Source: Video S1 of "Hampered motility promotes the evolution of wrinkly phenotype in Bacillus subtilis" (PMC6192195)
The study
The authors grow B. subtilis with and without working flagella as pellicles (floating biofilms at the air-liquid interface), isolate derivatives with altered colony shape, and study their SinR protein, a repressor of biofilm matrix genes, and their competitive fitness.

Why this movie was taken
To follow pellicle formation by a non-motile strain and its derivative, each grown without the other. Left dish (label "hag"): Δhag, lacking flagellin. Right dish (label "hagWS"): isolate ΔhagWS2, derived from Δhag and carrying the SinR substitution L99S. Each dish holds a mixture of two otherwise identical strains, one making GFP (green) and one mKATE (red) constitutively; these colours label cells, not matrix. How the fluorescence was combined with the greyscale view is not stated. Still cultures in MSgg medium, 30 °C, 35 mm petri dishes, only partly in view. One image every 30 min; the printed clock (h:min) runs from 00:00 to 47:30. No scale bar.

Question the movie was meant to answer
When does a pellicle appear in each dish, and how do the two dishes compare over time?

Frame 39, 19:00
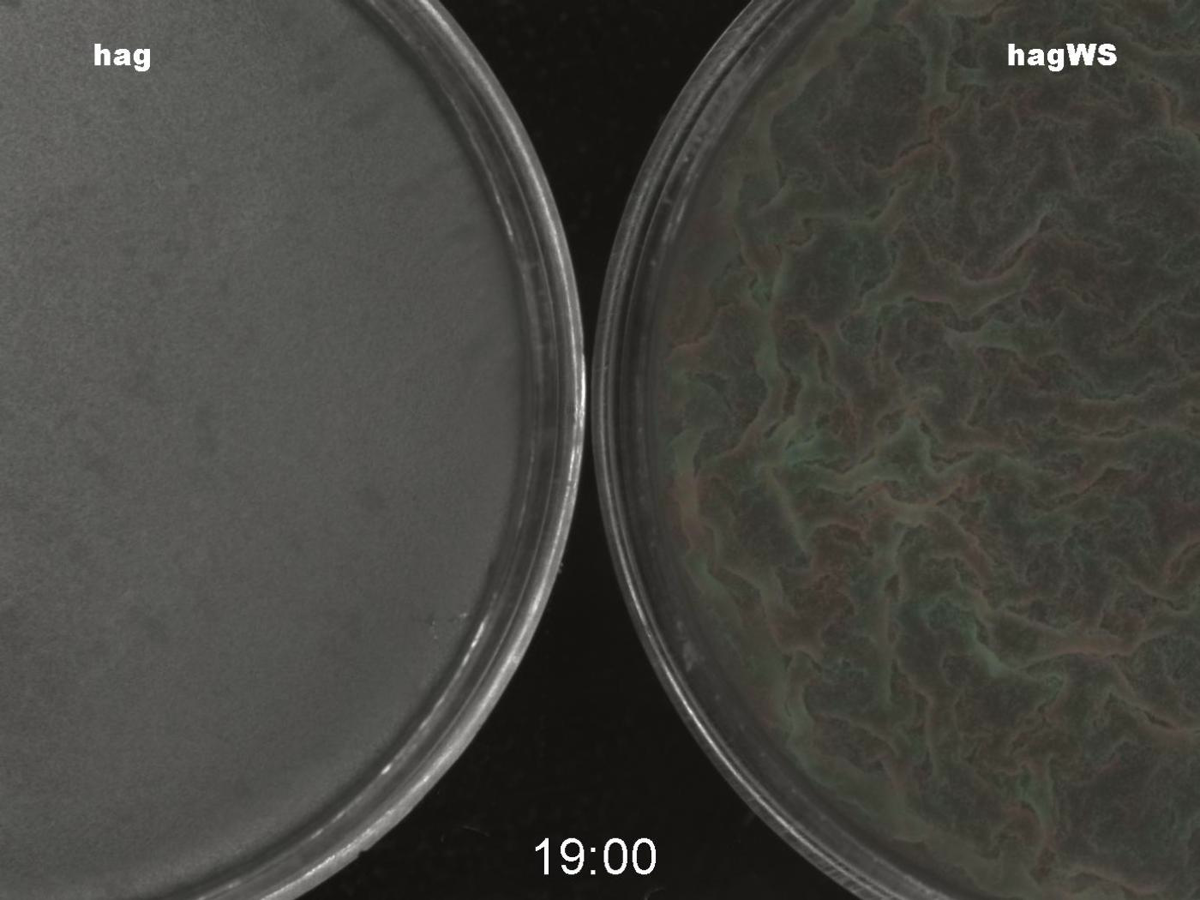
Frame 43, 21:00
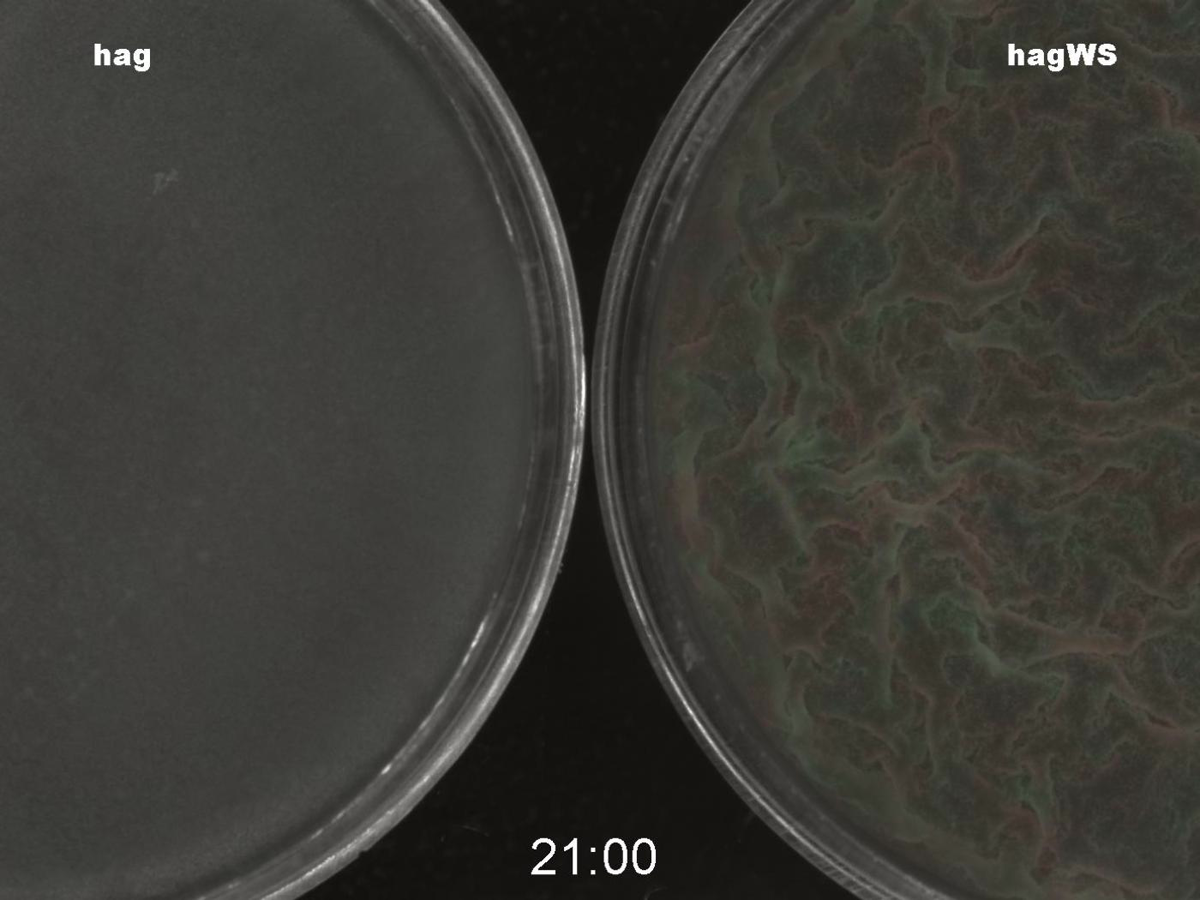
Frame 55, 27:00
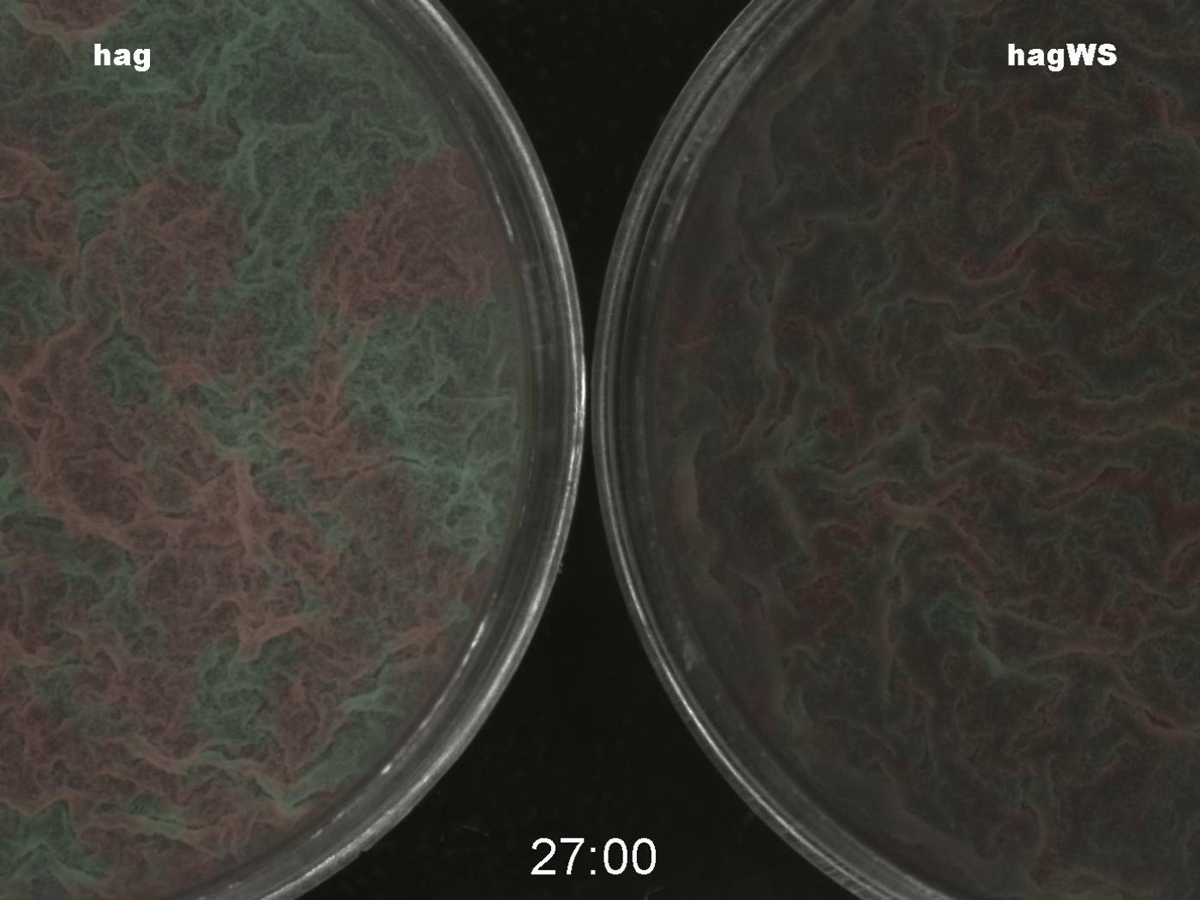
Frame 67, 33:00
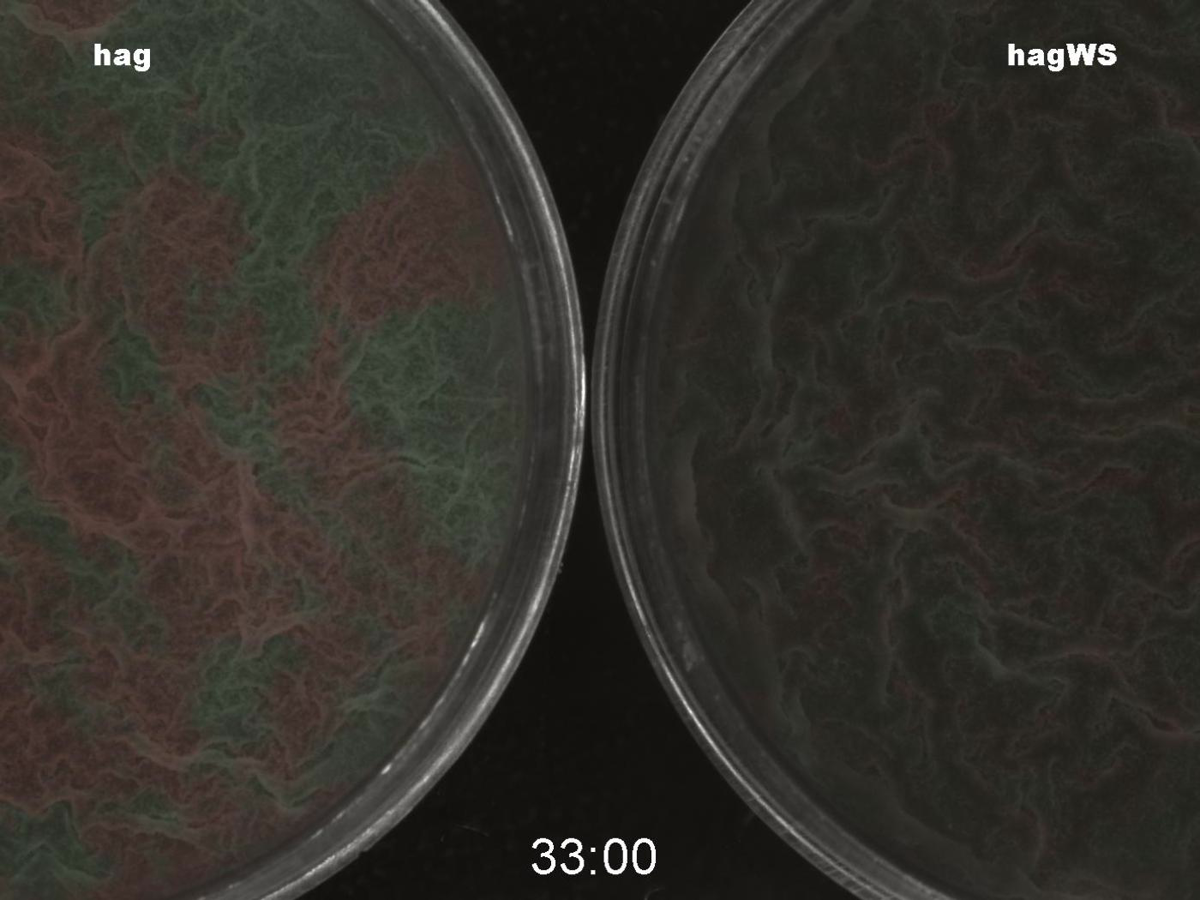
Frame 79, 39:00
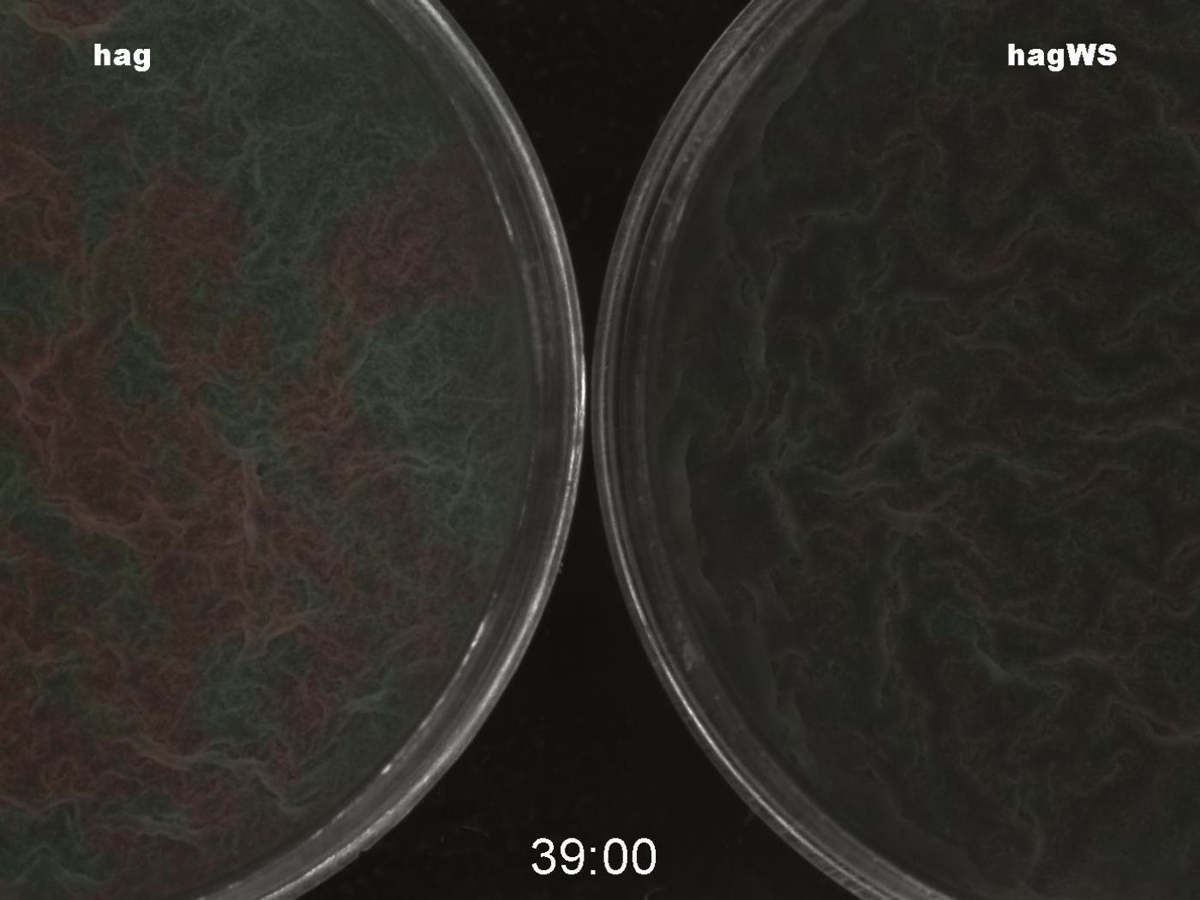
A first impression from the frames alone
The hag pellicle is a mosaic of a few broad single-reporter territories, as if few founders built it. Seen: GFP and mKATE cells in hag occupy coherent regions up to several millimetres across (if the dish is 35 mm), with sharp borders that barely move. hagWS shows only small patches along its folds. The hag liquid was evenly cloudy for hours beforehand, so a film laid down at random from that suspension should have been finely mixed. Inference: a few founding lineages spread over the surface. They could be rare early matrix producers, local clumps that reached the surface, or newly arisen matrix-overproducing mutants like the hagWS isolate itself. If mutants, the hag pellicle would already be evolving while it first forms. The opposite expectation, that clumpy hagWS should be the coarser mosaic, makes the contrast more surprising.

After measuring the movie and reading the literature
Non-swimming biofilm grows as a two-colour patchwork
In the one dish filmed, two differently coloured but otherwise identical non-swimming Bacillus strains formed a floating film of millimetre-wide single-colour patches that then stayed put, a patchwork the authors already show and attribute to the cells' inability to mix.

Untested first: the movie cannot show which cells founded the patches or whether they are mutants, and there is one dish per strain.

What is seen is firm. In the one hag dish, GFP and mKATE cells occupy separate areas about 1-2 mm in scale, some merging into much larger ones. The colour pattern decorrelates over about 40 px in hag and 22 px in hagWS, roughly 1.2 and 0.65 mm if the dishes are 35 mm; hag is coarser in 6 of 6 sub-windows. Matching colour strength, requantising, and reducing the maps to red or green only do not remove this, though the contrast is smaller, 1.3-1.5 times, by chord length.

The final hag pattern is detectable from 18:00, when the surface closes and about four hours before wrinkles, and then persists: correlation with the 30:00 map is 0.97 at 26:30 and 0.80 at 47:30. So it is not made by later folding or takeover across patches. When it began is not known, because before closure under 2% of pixels carry any colour.

The simplest explanation is that cells without flagella stay beside their sisters, so each clump or lineage at the surface grows as a single-colour patch. Simulated random mosaics with hag's patch scale need roughly 300-800 founders per dish, so "a few founders" is too strong; the model does not fit both size measures with one number.

The source paper already shows and explains the mosaic. Fig. 4a has a coarse hag GFP + hag mKATE well beside a finely mixed motile wild type, and the text gives inability to mix without flagella as the explanation. The same figure speaks against the reader's contrast: hagWS + hagWS looks as coarse by eye. In the movie the hagWS pattern reaches its final form only as folds grow, so its finer mosaic may partly reflect folding.

The mutant-founder idea has one support, the high frequency of wrinkly colonies from hag pellicles in Fig. 1b. Against it, closure is nearly uniform, wrinkles stay unlike hagWS, and grey level does not follow colour. Mutation is also not needed, since a pair already carrying L99S is patchy. Elsewhere, low founder density segregates isogenic colonies (PMC9122948), and isogenic strains mix more than nonkin in pellicles (PMC9499035).

Verdict: a confirmed pattern, already in the paper. What is left is its persistence from 18:00 in one dish.

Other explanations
1) Patches founded by new sinR-type matrix overproducers (about 10%). For: wrinkly colonies have a median near 0.86 (read by eye) in hag pellicles (Fig. 1b); hagWS displaces hag (Fig. 4a). Against: closure looks nearly uniform, hag wrinkles stay unlike hagWS, grey level does not mark territories, and a pair in which both strains already carry L99S is patchy too. Genotype untested.
2) Clumped inoculum or chains in the bulk (compatible with the main explanation, unseparated here). PMC6499031 reports longer filaments in the liquid for hag than wild type. Against a simple link: hagWS is the clumpier culture but the finer mosaic, and its early grey clumps do not predict its colours (r at most 0.03).
3) Fading, display or fold artefact creating the hag patches: under 5% (pattern precedes wrinkles).
4) hag/hagWS size contrast as a genotype property: about 20%. Against: in Fig. 4a hagWS+hagWS patches are as large by eye, and the hagWS pattern develops with folding. Dish-to-dish variation or folding is more likely; one dish each.

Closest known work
PMC6192195 (source, opened) is nearest: same strains, same mosaic, same main cause. Left as new: only that in one dish the pattern is already detectable at 18:00 and persists to 47:30. 
PMC9122948 (passages opened): low founder density segregates isogenic B. subtilis in colonies on solid medium; not pellicles. 
PMC9499035 (passages opened): in pellicles isogenic/kin strains mix more and nonkin form patches; natural strains, microscopic scale, no flagella test in passages read. 
PMC6499031 (passages opened): hag pellicles delayed, longer filaments below; no lineage colours. 
PMC4258274 (search result only): sinR mutants in laboratory evolution. 
PMC4184017 could not be opened; the source's reference 18 (Hölscher 2015) was not found in the open collection.

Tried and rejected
Rejected: fading or quantisation as cause of hag patch size, smoothing scale, drift. Withdrawn after rechecking: that the pattern is laid down at closure; colour before closure is too close to neutral to tell. Rejected: "a few" founders (model-dependent). Not found: a grey precursor of the patches in either dish. Weak late grey-colour correlation (0.085 at frame 61, null SD 0.038) is about 2 SD and not interpreted. Phase-correlation shifts before frame 48 failed and were not used. A check returned nothing and was rerun as a check. Fig. 4a could not be measured in the sandbox, so comparisons with it are by eye.

